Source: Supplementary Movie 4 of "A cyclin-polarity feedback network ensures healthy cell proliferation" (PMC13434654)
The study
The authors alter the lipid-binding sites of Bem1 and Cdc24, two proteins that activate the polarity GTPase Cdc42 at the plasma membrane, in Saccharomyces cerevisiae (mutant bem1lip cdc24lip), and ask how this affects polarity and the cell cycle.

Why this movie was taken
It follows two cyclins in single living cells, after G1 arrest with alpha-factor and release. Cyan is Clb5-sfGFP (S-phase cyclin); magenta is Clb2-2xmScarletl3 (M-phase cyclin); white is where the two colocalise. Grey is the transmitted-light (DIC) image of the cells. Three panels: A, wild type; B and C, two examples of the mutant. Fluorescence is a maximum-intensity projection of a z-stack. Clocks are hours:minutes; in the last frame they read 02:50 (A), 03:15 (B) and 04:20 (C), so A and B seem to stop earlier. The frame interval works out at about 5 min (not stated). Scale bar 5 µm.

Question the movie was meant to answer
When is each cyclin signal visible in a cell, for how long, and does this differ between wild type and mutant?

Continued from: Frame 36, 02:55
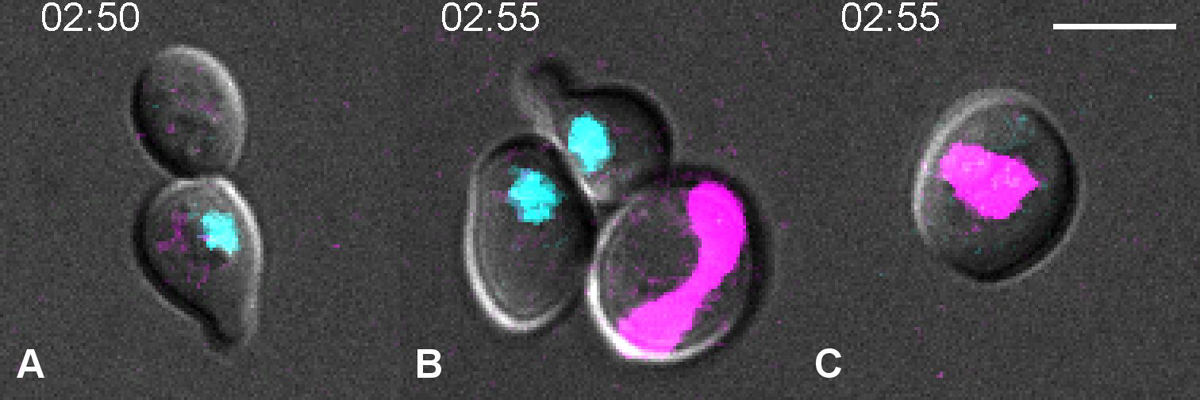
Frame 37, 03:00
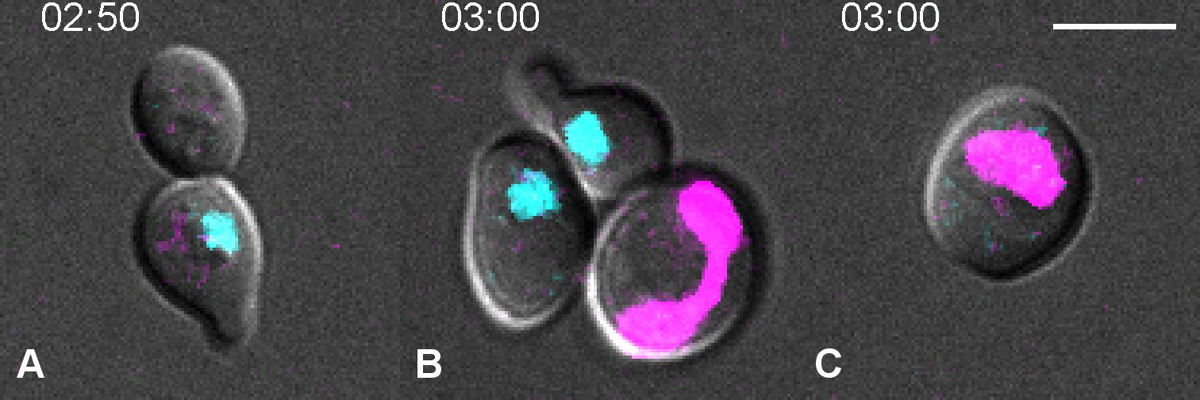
The rounder mutant cell carries its unbudded anaphase further. Its Clb2-filled nucleus is now a dumbbell: the bridge between the lobes thins from about 1.5 to 1 µm, while overall length changes little. Narrowing between two full lobes is expected in closed mitosis, as nuclear contents move to the ends and the envelope between them is drawn into a neck. This strengthens the anaphase reading, although the vacuole could still help to bend and squeeze the middle, and the lobes have not separated. Both keep strong Clb2 about 105 minutes after it became strong, but only 10 minutes into the stretch, when the wild-type nuclei still held theirs; a spindle-position hold cannot yet be told from normal timing.

In C, the nucleus moves toward the cortex and lengthens from about 3.6 to 4.5 µm, still a single oblong mass without a waist, and Clb2 persists at about 90 minutes. This is slightly longer than its earlier deformations, so it could be repositioning or the first sign of spindle elongation.

The sisters in B keep nuclear Clb5; the mother remains unbudded about 35 minutes after its Clb5 became strong, against about 50 before its first bud.

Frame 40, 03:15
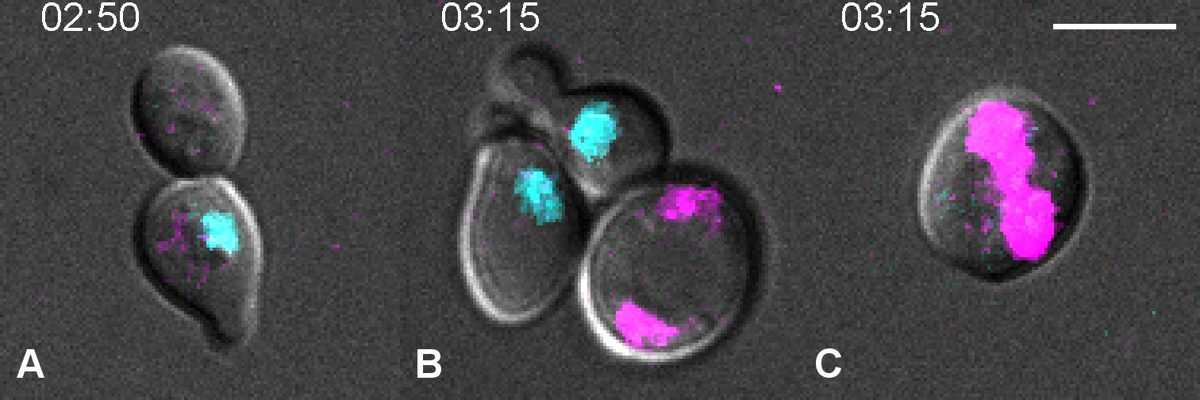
The rounder mutant cell completes nuclear division without a bud and begins to exit mitosis. The Clb2-filled nucleus stays bridged until 03:10; by 03:15 it is two separate masses at opposite sides of the cell, one already weak and patchy. This drop within 5 minutes, about 120 minutes after Clb2 became strong, fits APC/C-driven destruction and would leave one binucleate cell. Clb2 starts falling about 25 minutes after nuclear extension, against roughly 15 in wild type. Most of the delay therefore came before anaphase, where Swe1 restraint is the likelier cause; any spindle-position hold afterwards was brief or has been overridden.

C's nucleus lengthens from about 4.5 µm at 03:00 to nearly 6 by 03:05 and 7 by 03:15, while it turns and gains a waist. This is probably anaphase too. Its Clb2 remains strong at about 105 minutes.

The B sisters retain Clb5. The daughter's bud enlarges; the mother may be budding beside the old neck, about 50 minutes after its Clb5 became strong, though overlap makes this uncertain.

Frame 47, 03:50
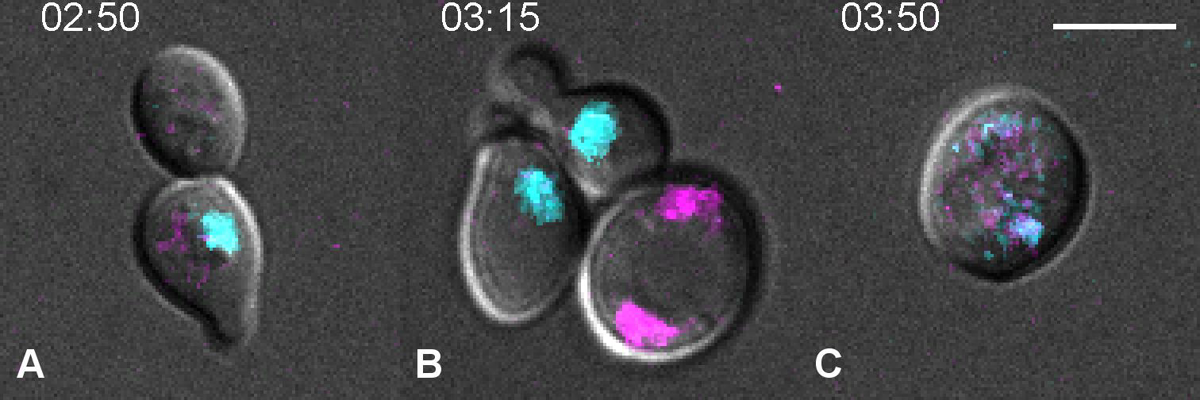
The mutant cell in C finishes nuclear division inside one unbudded cell, exits mitosis and probably begins another cycle. The bridge between its Clb2-filled lobes narrows at 03:20, is a thin strand by 03:25 and is gone by 03:30, so my anaphase reading at 03:15 holds. Both nuclei then dim almost together and nuclear Clb2 is nearly lost by 03:45, about 135 minutes after it appeared, consistent with APC/C-Cdh1 acting throughout a shared cytoplasm. Faint Clb2 also scatters through the cytoplasm from about 03:20, so some may leave the nuclei, not be destroyed. As in the rounder cell, the longest delay came before anaphase.

Faint Clb5 returns around both nuclei from 03:40 and gathers most clearly in one by 03:50. The binucleate cell is therefore probably passing Start again without having budded or divided.

Both unbudded cells lost their first Clb5 about an hour or more before anaphase, so for them transcriptional shut-off and turnover fits better than APC/C-Cdc20, which would also normally trigger anaphase. The A and B sequences have ended.

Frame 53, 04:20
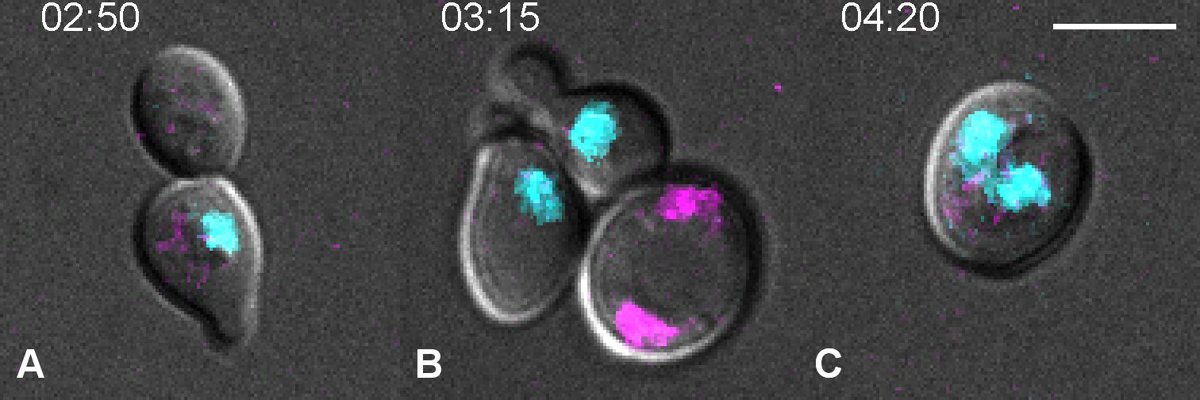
The binucleate mutant cell in C has passed Start again, as I suspected at 03:50, still without a bud. Clb5 gathers in both nuclei by 04:00, is strong by 04:05 and fills two compact masses by 04:20. The brighter nucleus changes between 03:50 and 03:55, so neither clearly leads; near-synchronous filling fits two nuclei importing Clb5 from one cytoplasm. Traces of Clb2 overlap them until about 04:05, then fade, and faint cytoplasmic Clb2 signal also declines by 04:20. Clb5 is strong about 20 minutes after nuclear Clb2 loss, against 30 in the wild-type mother, so re-entry is not slow. If both nuclei replicate, DNA content per cell will probably rise further.

The nuclei move from about 4 to 2.5 µm apart and almost touch in projection, perhaps through microtubules or vacuole rearrangement; fusion is not shown.

Overall, strong Clb2 lasts at least 120 minutes in the rounder unbudded mutant and about 135 in C, against 45 in wild type and 35 in the budded mutant. Prolonged Clb2 therefore goes with failed budding, probably through Swe1, which restrains Cdk1 when polarity fails (PMC7876276), and the nuclear cycle eventually continues without polarity.

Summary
Budding yeast couples two systems: Cdc42 polarity, helped by Bem1 and Cdc24 binding the membrane, builds the bud, while Clb5 and then Clb2 drive replication and mitosis. The wild-type cell filled its nucleus with Clb5 by 00:40, budded at 00:55, gained Clb2 around 01:25, separated its nuclei by 02:00 and cleared Clb2 by 02:10. Its mother regained Clb5 by 02:40.

All three mutant cells had strong Clb5 by 00:20, yet only one budded, late, at about 01:10. It cleared Clb2 by 01:55, and its daughter rebudded from 02:45. The other two stayed unbudded and grew all round, by roughly 1-2 µm in width, while holding Clb2 in one nucleus. The rounder cell in B began anaphase around 02:50 and held two nuclear masses by 03:15. C separated its nuclei by 03:30, lost nuclear Clb2 by 03:45 and refilled both with Clb5 by 04:05. Swe1 restraint probably explains the long wait before anaphase, but this movie does not test it.

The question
In wild type, Clb5 is bright from about 00:35 to 01:40 (65 minutes) and Clb2 visible from 01:25 to 02:10 (45 minutes). In the budded mutant, Clb5 is bright from 00:15 to 01:30 (75 minutes) and Clb2 visible from 01:20 to 01:55 (35 minutes). In the unbudded mutants, bright Clb5 lasts about 60 minutes in the rounder cell, to 01:10, and 100 minutes in C, to 01:50, with fainter signal before and after. Clb2 is strong from 01:15, after traces from 01:00, to beyond 03:15 in B, so 120 minutes is a minimum, and from 01:30 to 03:45 in C (135 minutes).

The movie therefore shows a much longer Clb2 window in unbudded mutants, and a clearly longer bright Clb5 window only in C. It answers only partly for the genotypes: four starting cells, a saturated display, unequal recording lengths, and mutant Clb5 already faintly present at 00:00.

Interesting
First, nuclei divide inside one unbudded cell, and C then re-enters the cycle with two. I am confident of this: another movie of the study shows a long spindle between two nuclear masses in an unbudded mutant. I am less sure of the mechanism, Swe1 delay followed by adaptation and a brief or bypassed spindle position checkpoint. A further movie, in a related strain with Bem1 depletion, supports the first part: spindle poles take about 45 minutes from separation to wide anaphase spacing in one unbudded cell whose Cdk1 lacks the tyrosine Swe1 targets (Y19F), against about 100 with normal Cdk1. The same comparison in many cells, with deletion of SWE1 or BUB2 and Cdc14 markers, would separate the steps.

Second, Clb2 leaves the nuclei unevenly. In the rounder cell at 03:15 one nucleus is weaker, whereas C's nuclei dim almost together and faint Clb2 spreads through the cytoplasm from 03:20. Unequal APC/C activity between nuclei, or Clb2 leaving through a strained envelope, is possible, but my confidence is low: the first rests on one frame. Longer, unsaturated imaging with nuclear-envelope and Cdc14 markers would test it.

Third, mutants accumulate Clb5 about 20 minutes before wild type. Weakened pheromone signalling through Bem1 and Cdc24 could make the arrest leaky, with low to moderate confidence; larger starting size, or clocks not started at the same moment after release, are alternatives. Whi5 exit and a Fus1 reporter, measured during arrest in many size-matched cells, would distinguish these.

